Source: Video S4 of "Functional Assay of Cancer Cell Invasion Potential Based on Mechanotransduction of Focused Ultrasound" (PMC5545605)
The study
The authors apply low-intensity focused ultrasound, a non-contact mechanical stimulus, to cultured human prostate and bladder cancer cell lines that differ in invasiveness, and image intracellular calcium in many cells at once.

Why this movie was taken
It is the recording for DU-145, a prostate cancer line classed as strongly invasive by a Matrigel chamber assay; other lines were filmed in the same way. Cells plated in a dish are loaded with Fluo-4 AM (shown in grey, brighter when calcium rises). Single panel, widefield epifluorescence, 4× magnification. A red asterisk marks the centre of the 38-MHz ultrasound focus (about 150 µm in diameter) and is shown only while the stimulus is on. The protocol is 300 s of imaging at 1 Hz, with ultrasound from 50 to 200 s; playback is 60× real time, so about 2 s per movie frame. No scale bar is visible in the first and last frames.

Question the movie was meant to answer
Does calcium in these cells change in relation to the ultrasound stimulus, and if so, when and where in the field?

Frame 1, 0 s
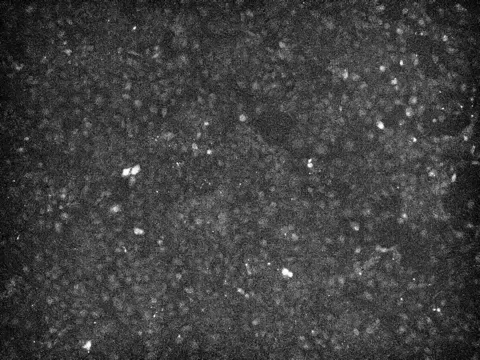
These DU-145 prostate cancer cells form a dense layer at rest, with cytosolic calcium probably near its baseline: most cells give only a faint, even Fluo-4 signal, and no asterisk is present because the ultrasound is still off. Cells in general hold free calcium near 100 nM by pumping it out across the plasma membrane and into the endoplasmic reticulum, so opening channels in either membrane can raise it within seconds. Mechanical force can do this directly through stretch-sensitive channels, or indirectly when cells release ATP, which acts on purinergic receptors and triggers IP3-driven store release in neighbours. The ultrasound will press on a spot only about 150 µm wide, roughly several cells across, so the experiment can test both whether the stimulated cells respond and whether a signal spreads beyond them.

A few scattered cells, single or paired, are already much brighter. They may be rounded, dying or dye-rich cells, or cells with spontaneously raised calcium; one frame cannot separate these, since Fluo-4 brightness also depends on dye loading and cell thickness. The darker patches are probably gaps or sparsely covered areas in the layer, which could matter if a signal has to pass from cell to cell.

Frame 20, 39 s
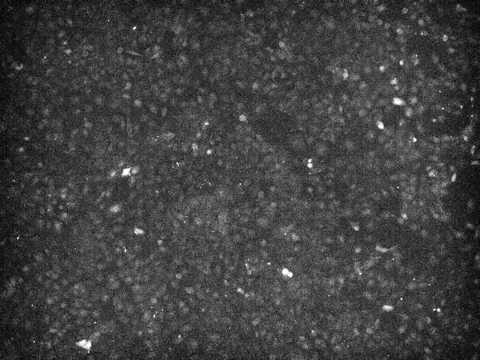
A few DU-145 cells are changing their calcium on their own before any ultrasound arrives, while most of the layer stays at its resting signal. Next to the bright pair in the left half of the field, a neighbour brightens by 20 s and is fading again by 39 s. One member of the pair dims over the same period while the other stays bright. Two isolated cells on the right side, far apart, light up between about 26 and 39 s, and cells at the bright cluster near the lower left edge also change.

Changes this fast rule out dye loading as the main cause in these cells, so some of the bright cells noted at the start were probably in a calcium transient. Those that stay constant may still be dye-rich or dying. The likely source is spontaneous IP3-driven store release or brief channel entry. The neighbour's rise beside the pair could reflect local signalling, but no wave spreads outward. This sparse activity is the baseline that any ultrasound response must exceed.

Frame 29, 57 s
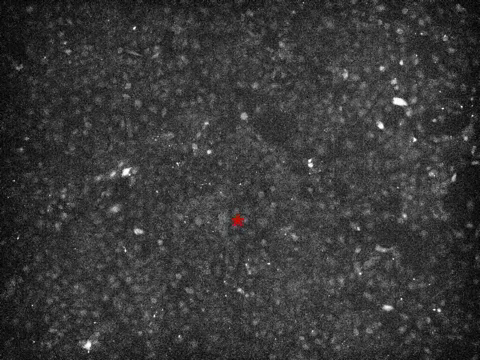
The ultrasound is now on, but the DU-145 cells around its focus show no calcium rise in the first 8 s or so, and no wave starts. Direct opening of stretch-sensitive channels usually raises calcium within seconds, so a strong, immediate response of this kind looks unlikely. A slower route through ATP and store release remains possible.

The clearest change is a loss of signal that calcium cannot explain. From 49 to 57 s the whole field dims by about 12%, in the cell-free gaps as well as over the cells, so this is probably loss of background or out-of-focus light rather than calcium being cleared. A very bright pair of cells, to the lower right of the focus and probably outside it, dims in place as the asterisk appears, is a faint blur by 51 s and is gone by 53 s. The timing suggests that radiation force or streaming detached or defocused loosely held cells, though the pair is not seen to drift and sudden dye leakage could look similar.

Farther away, cells beside the bright left-hand pair brighten by 57 s, while the lower-left cluster fades. Both resemble the earlier spontaneous activity, so neither can yet be credited to the stimulus.

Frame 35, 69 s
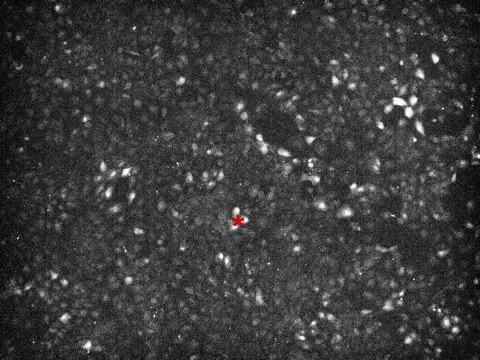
The DU-145 layer is now responding with calcium rises, after a delay of roughly 10 s from ultrasound onset. Cells touching the focus start to brighten at 59–61 s and are strongly Fluo-4-positive by 63 s. Scattered cells across the field join from 61–63 s and keep increasing to 69 s, far exceeding the earlier spontaneous activity, though most cells remain near rest.

This is not one wave expanding from the focus: distant groups rise almost together with the focal cells, while many cells in between stay dim. Recruitment looks local instead, as neighbours join the bright cells at upper right and left, and cells light up successively along the edge of a gap.

The delay and clustering fit ATP release with IP3-driven store release, but are not proof. Diffusion from the focus is probably too slow to reach distant groups, so streaming or sound spreading beyond the focus may have triggered them. The left-hand brightening at 57 s may have been an early part of this response.

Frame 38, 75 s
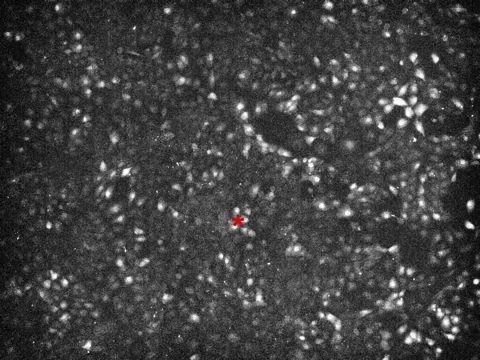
The DU-145 response is spreading by recruitment: the share of measured cells with raised calcium nearly doubles, from about 17% at 69 s to 31% at 75 s, while most early responders stay bright. The bright cluster at upper right gains cells around its edge from 71 s, cells fill in around the central gap, and new responders appear at upper left and beside the far-right gap. Recruitment is continuous through the interval, without one synchronous step.

Around the focus, the cells touching it stay elevated, although the one just above and the one beside it are past their peaks. Only a few cells just below and to one side join. In the wider surroundings of the focus responders are no denser than at the right side, which again argues against a single wave from it. Growth around several scattered groups fits local relay, probably by released ATP or gap junctions, although cells with different thresholds sharing one widespread stimulus could look similar.

Cells that stay bright for more than 6 s probably combine store release with calcium entry, but Fluo-4 cannot distinguish these sources.

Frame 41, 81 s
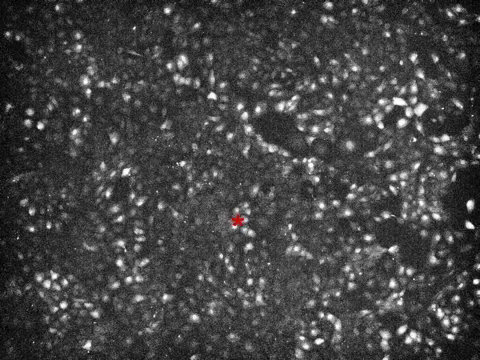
The DU-145 response is now a turnover: new cells keep raising calcium, while some early responders start to recover although the ultrasound is still on. Recruits appear far from the focus, in small groups at the left edge, upper left and lower left, and beside the far-right gap. They join throughout the interval, so no single moment recruits the layer, and gains still outnumber losses by more than two to one.

The bright upper-right cluster shows both phases side by side, as cells on its far side dim while neighbours toward the central gap brighten. At the focus, the cell just above the asterisk fades partly and one slightly below brightens, with no dense ring of responders forming.

Individual rises therefore seem to last about 10–20 s in some cells, probably ending as pumps clear calcium and IP3 receptors inactivate. Staggered starts among neighbours fit local relay, but differing thresholds to a widespread stimulus would also stagger them.

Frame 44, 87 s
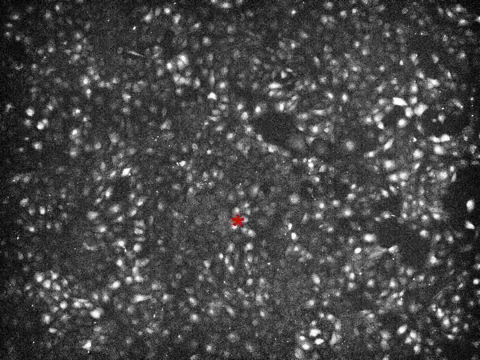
The DU-145 layer is still recruiting cells faster than it loses them, so the response keeps widening more than 35 s into the ultrasound. New Fluo-4 rises appear in small groups along the upper left edge, at the left side and below the bright upper-right cluster. There, several cells and an elongated pair brighten steadily from 81 to 87 s, so at least these rises are gradual rather than a compression step.

Recovery runs alongside: cells on the lower margin of the central gap and in the curved group near the bottom edge dim, while the core of the upper-right cluster stays bright. That core is one of the two isolated cells that lit up before the ultrasound, so its brightness reports a lasting rise and not simply more dye. The 10–20 s duration noted earlier therefore does not apply to every cell; sustained ones probably have prolonged entry or repeated store release, or are damaged.

Cells touching the focus hardly change, although a few farther to its right brighten. Recruitment thus continues without a front leaving the focus, compatible with local ATP relay or with unequal sensitivity to a shared stimulus.

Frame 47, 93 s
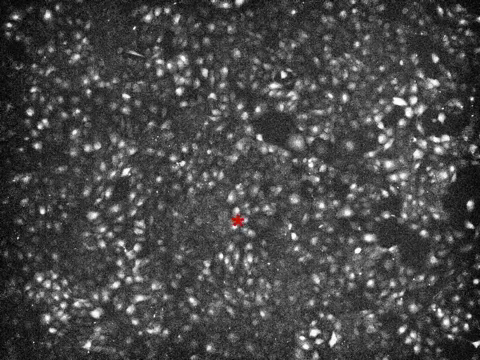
The DU-145 layer is still gaining responders about 40 s into the ultrasound, and recruitment has now reached cells near the focus, though not touching it, that had stayed dim. Fluo-4 rises in a cell slightly above the focal ones and in a loose group to the upper right. Cells there join after many distant ones, so distance from the focus does not set the delay.

The cell directly above the asterisk, an early responder that had partly faded by 81 s, brightens again. It never returned to rest, so this is a second rise on a raised plateau, which would fit stores refilling and IP3 receptors recovering while the stimulus continues.

Elsewhere, cells join beside the bright upper-left group, at mid-left and at the lower edge of the central gap, while some responders on the gap's left rim dim. Much of the change falls between 89 and 91 s, a step that compression probably sharpens, so the apparent synchrony is not evidence for a shared trigger.

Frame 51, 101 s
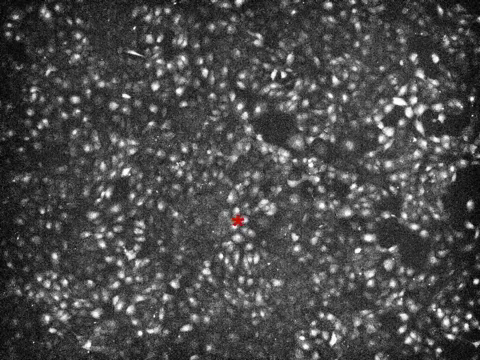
The DU-145 response is still widening about 50 s into the ultrasound, and responders around the focus are now denser. Cells just below the asterisk brighten from about 95 s, and so does a compact group to its upper right. Unlike the few cells touching the focus, which led, this surrounding zone joins late and only now reaches the share of responders seen elsewhere, about 60%.

Between the focus and the central gap, the calcium rise passes along an elongated cell or adjoining pair: the right end is bright first, and the left end follows from 95 to 99 s. A spread over several seconds fits regenerative store release or transfer to a neighbour, giving local relay some support. Cells on the gap's lower rim also join by 97 s, while one beside the lower-right gap rises gradually to 101 s.

Recovery continues as cells at the left side and some in the right-hand cluster dim, probably because pumps are clearing calcium while the stimulus persists.

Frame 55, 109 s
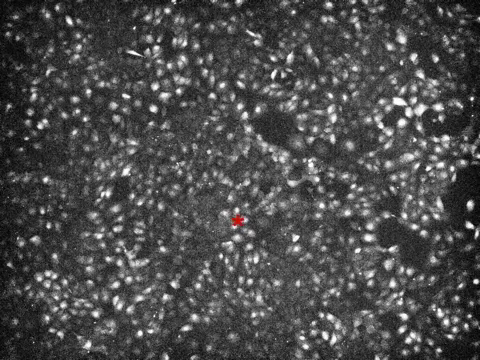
The DU-145 response is shifting from widening to turnover: gains now barely exceed losses, and about 65% of measured cells have raised calcium while the ultrasound is still on. Near the focus, the compact group to the upper right of the asterisk, which joined at 93–97 s, is already fading from about 103–105 s. In its briefest cells the rise is thus ending after about 10 s, probably as stores empty, IP3 receptors or purinergic receptors desensitize, and pumps clear the ion.

The cells touching the asterisk do not follow. They stay well above rest, and a neighbour just below is still rising, so cells sharing the focal region differ in how long they hold calcium up. Continued stimulation therefore neither guarantees a plateau nor prevents one.

Recruitment continues elsewhere. An elongated cell below the bright right-hand cluster rises gradually from 101 to 107 s, a neighbour near the far-right gap joins by 105 s, and others brighten near the top and left edges. The cluster's core stays high. New rises far from a recovering focal group fit local relay or uneven thresholds, with no front spreading outward.

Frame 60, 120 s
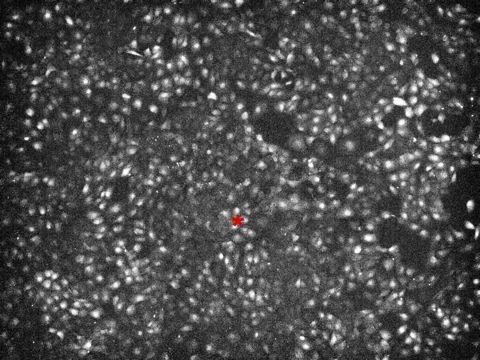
The DU-145 layer has reached a plateau about 70 s into an ultrasound exposure that is still on: close to 70% of measured cells have raised calcium, and cells that fade are nearly balanced by cells that rise. The curved group near the bottom edge, the ring of cells above the central gap and the branched cell at lower left all lose Fluo-4 signal. The elongated cell between the focus and the gap fades gradually from about 111 to 120 s, as does a bright cell to the right of the focus. Gradual declines like these suggest pumps outpacing calcium release and entry; bleaching is less likely, because other cells stay bright or brighten.

Recruitment persists in patches. A loose band of cells to the right of the focus rises by 114–116 s and holds to 120 s, and some cells in the right-hand region also brighten. Cells touching the asterisk stay raised and change little, so the band does not look like a front leaving the focus. Staggered, patchy rises still fit local relay or uneven recovery from desensitization, but neither is shown directly.

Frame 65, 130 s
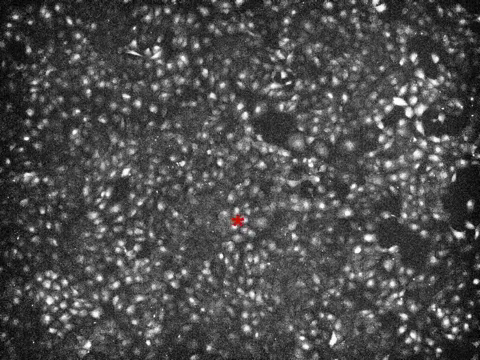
The DU-145 layer is now in patchy turnover about 80 s into the ultrasound: scattered cells fade while others raise calcium, with no net wave. Around the upper-right cluster, neighbours on its margins and an elongated cell just below it, beside the large gap, become strongly Fluo-4-positive and peak at about 128 s. The elongated cell had already peaked near 71 and 101 s and dimmed in between, so this is its third rise at intervals of almost 30 s. A steady rhythm of this kind suggests repeated store release, refilling and recovery of IP3 receptors.

Beside the central gap, one large, broad cell rises from about 120 to 126 s, its second rise, and a broad neighbour begins to follow by 130 s. A bright pair also appears at the top edge, far from the focus.

Recovery continues in the upper-left field, in parts of the right-hand region and in the band to the right of the focus. The cell just above the asterisk dims slightly, while a few cells slightly farther up and to the right brighten modestly.

Continued stimulation therefore sustains asynchronous, partly repetitive activity in the cells, with the layer as a whole staying on a plateau.

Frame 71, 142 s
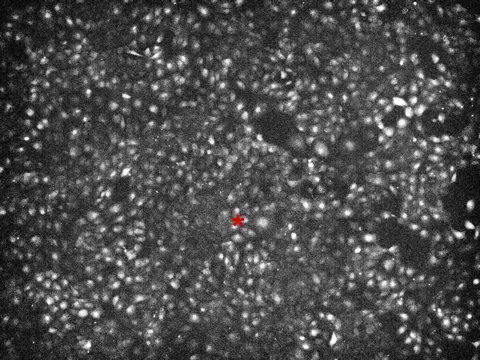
The DU-145 layer stays in asynchronous turnover about 90 s into the ultrasound, and individual neighbours now move in opposite directions. Beside the central gap, the broad cell that rose first dims slowly while its later neighbour brightens by 132–134 s and holds. At the upper-right cluster, the elongated lower cell fades progressively from about 132 s, ending its third rise, as a cell on the rim of the adjoining small gap brightens and remains high to 142 s. Neighbours that share nearly the same mechanical and chemical surroundings can therefore be in different phases, probably because each has its own store filling, pump activity and receptor state.

Near the focus, a broad cell just to its right gains Fluo-4 signal by about 136 s, and a small pair farther to the lower right brightens by 134 s. Parts of the band to the right fade, and so does the pair at the top edge. These few focal recruits form no expanding front, so local relay and uneven cell sensitivity both remain possible.

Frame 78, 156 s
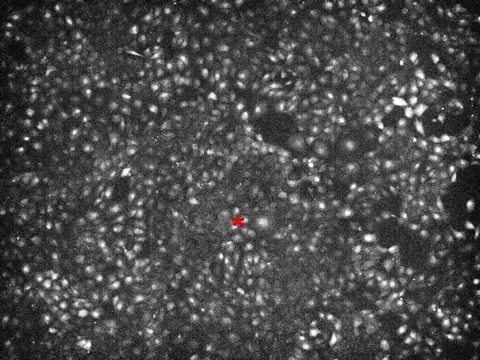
The DU-145 layer begins to recover as a whole about 105 s into the ultrasound, although the stimulus is still on: the share of measured cells with raised calcium, near 70% until about 144 s, slips to about 66% as losses outnumber gains. Exhausted stores, desensitized receptors or less released messenger could all contribute.

Asynchronous turnover continues within this decline. Cells just above the upper-right cluster brighten by 150 s, and the elongated cell beside the adjoining large gap rises again to a peak at about 156 s. This is its fourth rise, 27–30 s after each previous one, so it is oscillating. The cluster's brightest core cell stays high, while the cell on the small gap's rim fades.

Beside the central gap, three cells now give a sequence: the first faded earlier, the second declines gradually from 144 to 152 s, and a third, farther from the gap, rises by 150 s and stays bright. This order fits local relay, perhaps by ATP, but three cells with unequal timing could produce it by chance.

Near the focus, the broad cell to its right remains elevated, whereas the small pair to the lower right fades by 150 s, probably as pumps clear calcium. No front leaves the focus.

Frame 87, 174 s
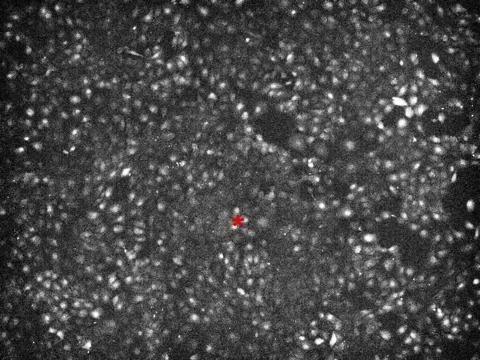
The DU-145 layer is recovering more than it is recruiting about 120 s into the ultrasound, with new calcium rises confined to single cells or small groups. At the upper-right cluster, a cell just below the core rises sharply between 162 and 166 s and stays strongly Fluo-4-positive to 174 s. This is its fourth rise, after peaks near 79, 111 and 142 s. The elongated neighbour beside the large gap fades over much the same period, ending its own fourth rise. Both therefore oscillate, but the elongated cell repeats roughly every 28 s and the other roughly every 31 s, and the lag between them has grown from about 8 to 16 s. Such drift points to two independent rhythms rather than a signal passed from one to the other.

At the focus, the broad cell to the right declines gradually from about 154 s, while the cell directly above the asterisk brightens to a peak at about 166–168 s and is dimming by 174 s. This is probably another rise in the cell that responded earlier, which would fit repeated store release and refilling under continued stimulation.

The curved cell below the central gap and cells along the large gap's lower rim also dim, probably as pumps clear calcium. No front leaves the focus.

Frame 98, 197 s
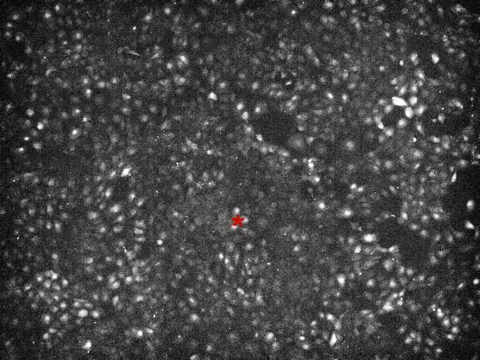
The DU-145 layer is still recovering on balance almost 150 s into the ultrasound, with just under half of the measured cells still raised, but some cells keep firing in rhythm. The elongated cell beside the large gap rises again between 178 and 186 s and dims by 197 s: its fifth rise, 27–30 s after each previous one and of similar height. Such regularity suggests a slow oscillation, probably from store release, refilling and recovery of IP3 receptors. The cell just below the upper-right core falls between 178 and 191 s and is climbing again by 197 s, on its own slower rhythm.

A different behaviour appears toward the lower right, between the lower-right gap and the bottom edge. A single cell that had begun to brighten slowly around 170 s climbs steadily through 197 s, becoming one of the brightest there while its surroundings fade. A rise this slow and one-directional is not an ordinary transient; it may be sustained calcium entry, loss of calcium control in a damaged cell, or a change of cell shape.

The lower rim of the central gap brightens from about 182 s and fades by 197 s, while much of the curved group near the bottom edge declines. At the focus, the cell directly above the asterisk dips to about 182 s and rises again by 194–197 s, but the broad cell to its right returns close to rest, and no front leaves the focus.

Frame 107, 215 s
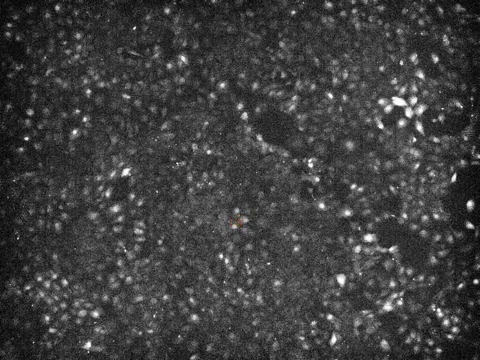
The ultrasound stops at about 200 s, and the DU-145 layer now moves toward rest more broadly than before, but gradually. Most active cells keep their Fluo-4 signal just after switch-off, then the groups at lower left, mid-left and upper left and the curved group near the bottom edge dim together through 215 s, with the decline steepening from about 210 s. An isolated cell left of the focus fades progressively from 203 s. With the stimulus gone, pumps probably outpace store release and entry. Because recovery had begun earlier, the stop may have sped it up rather than started it.

The upper-right cluster does not follow: its core stays high, and cells around its small gap brighten. The elongated neighbour beside the large gap peaks again at about 213 s, its sixth rise, on time and nearly as high as before, so its slow oscillation outlasts the force. The cell below the core also rises again, at about 207 s. The lower-right cell that began brightening earlier is still climbing through switch-off. Together these argue against bleaching as the main cause of the dimming.

A few cells at the focus remain modestly elevated, but the asterisk had partly hidden them, so a new rise there cannot be claimed.

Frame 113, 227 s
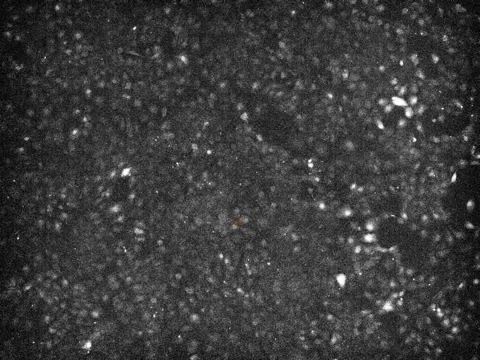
The DU-145 layer is returning toward rest almost everywhere about 25 s after the ultrasound stopped, as cells probably pump calcium out and back into stores faster than it enters. The lower-left group, scattered cells at upper left and the rims of the central gap lose Fluo-4 signal, much of it by 221 s, and the cells near the bottom right fade more slowly to 227 s. The focal cells also dim, without leading or lagging the distant ones. A few bright cells stay constant and the slowly brightening cell toward the lower right is still gaining signal, so bleaching is unlikely; some of these cells may be damaged.

Activity has not ended. A cell at the left edge of the lower-right gap, just above a bright neighbour, rises between about 217 and 223 s and holds. It had given a similar rise during the ultrasound, near 105–115 s, but this one shows that new rises need no ongoing force. In the upper-right cluster the core stays high while its neighbours decline; the elongated cell beside the large gap fades again, ending its sixth rise after roughly 10–15 s, as before. Such late events could be residual ATP signalling or the spontaneous activity seen before stimulation.

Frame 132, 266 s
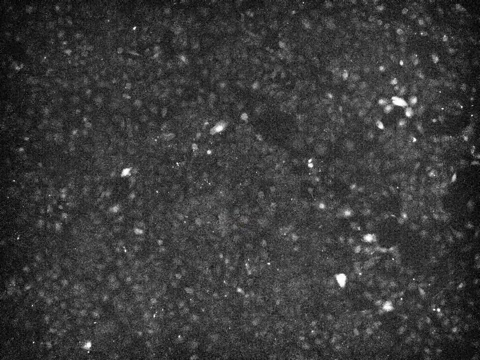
The DU-145 layer is now close to its resting state about 65 s after the ultrasound stopped, leaving sparse activity like that before stimulation. Fluo-4 signal keeps declining in scattered cells at upper left, at mid-left and toward the lower right corner, probably as pumps restore resting calcium. The cell at the edge of the lower-right gap that rose near 220 s fades between about 231 and 245 s while its neighbour below stays bright, so that late rise lasted roughly 20 s.

The rhythmic cells also fall quiet. The elongated cell beside the large gap, due to rise again near 240 s, stays low, and the cell below the upper-right core gives only one weaker rise at about 241 s. The oscillations thus end within about 40 s of switch-off, which suggests that the stimulus, or a messenger it released, had sustained them.

One new rise stands out: an elongated cell just left of the central gap is dim at 247 s, visible by 253 s and bright at 266 s. This gradual, isolated increase suggests spontaneous release or entry, though residual ATP cannot be excluded. Its neighbours have not followed by 266 s.

Focal cells rest near baseline; the faint asterisk there until 239 s is probably a compression leftover, not renewed stimulation. The upper-right core and the late-brightening lower-right cell stay bright. Both were dim at the start, so sustained calcium or damage is more likely there than heavy dye loading.

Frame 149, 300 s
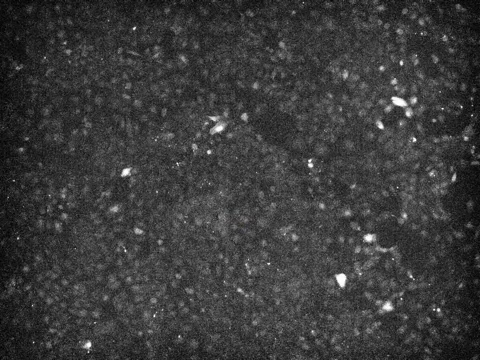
The DU-145 layer has settled back to a resting state with sparse activity about 100 s after the ultrasound stopped, and Fluo-4 signal in the focal cells stays low. Late recovery continues slowly in two cells to the right of the focus, and one neighbour of the upper-right core dims by about 284 s, probably as pumps finish clearing calcium. The core itself and the bright lower-right cell barely change. Both became bright during the recording, so persistent high calcium, perhaps with damage, is a better reading than dye loading.

Left of the central gap, the elongated cell that lit up by 266 s stays bright, and a slender neighbour just above it starts to rise near 290 s, is bright by 294 s and holds to 300 s. The delay of about 30–40 s fits local signalling, perhaps by ATP, but also independent spontaneous firing.

Overall, widespread calcium activity began about 10 s after ultrasound onset, started to decline from about 145 s while the stimulus was still on, and subsided faster after it ended, without a wave from the focus. This timing links it to the stimulus, but the movie does not identify the pathway.

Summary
DU-145 cells keep resting calcium low by pumping it out and into stores, so channel opening or store release raises Fluo-4 signal within seconds. Before stimulation only a few cells were active (0–39 s). The ultrasound came on at about 50 s with no immediate focal rise; the whole field, cell-free gaps included, dimmed by more than a tenth, which is not a calcium change. From 59–63 s, cells touching the focus and scattered distant cells responded almost together. Recruitment spread in patches (81 s) to a plateau at about 115–145 s, with close to 70% of measured cells raised. A typical rise lasted about 15–30 s, and about half of the measured cells rose at least twice; one elongated cell at upper right peaked six times, about every 28 s, from 71 to 213 s. This fits store release, refilling and receptor recovery, but no pathway was tested here. In the related PC-3 line, blocking IP3 receptors or pannexin-1 removed such oscillations, and destroying extracellular ATP or blocking its receptors stopped the spread between cells, which reportedly does not need gap junctions [PMC7325310]. Recovery outweighed recruitment from about 145 s, with the stimulus still on, and sped up after it stopped near 200 s. By 266–300 s the layer was close to rest, with a few persistently bright cells.

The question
Calcium changed in close relation to the stimulus: sparse activity at 0 s, a rise about 10 s after onset, widespread responders at 81 s, a peak at 120–142 s, fewer at 174 s, and near-baseline signal at 300 s. Responders lay across the whole field, far beyond the 150-µm focus, and the time of first response did not depend on distance from it. In the companion recording of PC-3 cells, by contrast, a front visibly spreads from the focus after a similar delay, while weakly invasive BPH-1 and PNT1A cells stay almost silent under the same protocol, so the stimulus does not simply brighten any dish. The movie answers when and where fairly clearly, but cause only partly. It is one DU-145 recording without a sham or a second stimulus, and recovery began before switch-off. It cannot separate direct force, streaming, sound spreading or released messengers.

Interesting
1. The few cells touching the focus respond among the first and stay raised for most of the exposure, yet the next zone out stays somewhat below distant areas (roughly 45% against 60–70% of cells raised at 156–174 s). Those cells may be less sensitive, desensitized or locally inhibited. Confidence is low to moderate for the pattern, as few cells lie there, and low for the cause. Test: move the focus within the same dish, and map responses against cell density.

2. Cells bordering gaps respond earlier: the median first rise is near 75 s, against about 87 s away from gaps. Edge cells may be more mechanically sensitive or more exposed to flow. Confidence is moderate for the timing, low for the cause. Test: make defined gaps, score response delay by distance from the edge, and repeat with apyrase or flow shielding.

3. A few cells switch to lasting brightness at unrelated times: the upper-right core at about 24–45 s, before the ultrasound; one beside the lower-right gap at about 77–85 s; one toward the lower right slowly from about 170 s; and one left of the central gap from 253 s. All were dim at 0 s, which rules out dye loading alone and favours sustained calcium or damage, not necessarily caused by the stimulus. Test: ratiometric imaging with a death marker, then removal of external calcium.

4. Two neighbours at upper right oscillate with different periods, about 28 and 31 s, and drift apart in phase, which argues that each has its own clock. Confidence is moderate, from one pair. Test: score phase drift over many neighbouring pairs, with and without apyrase.

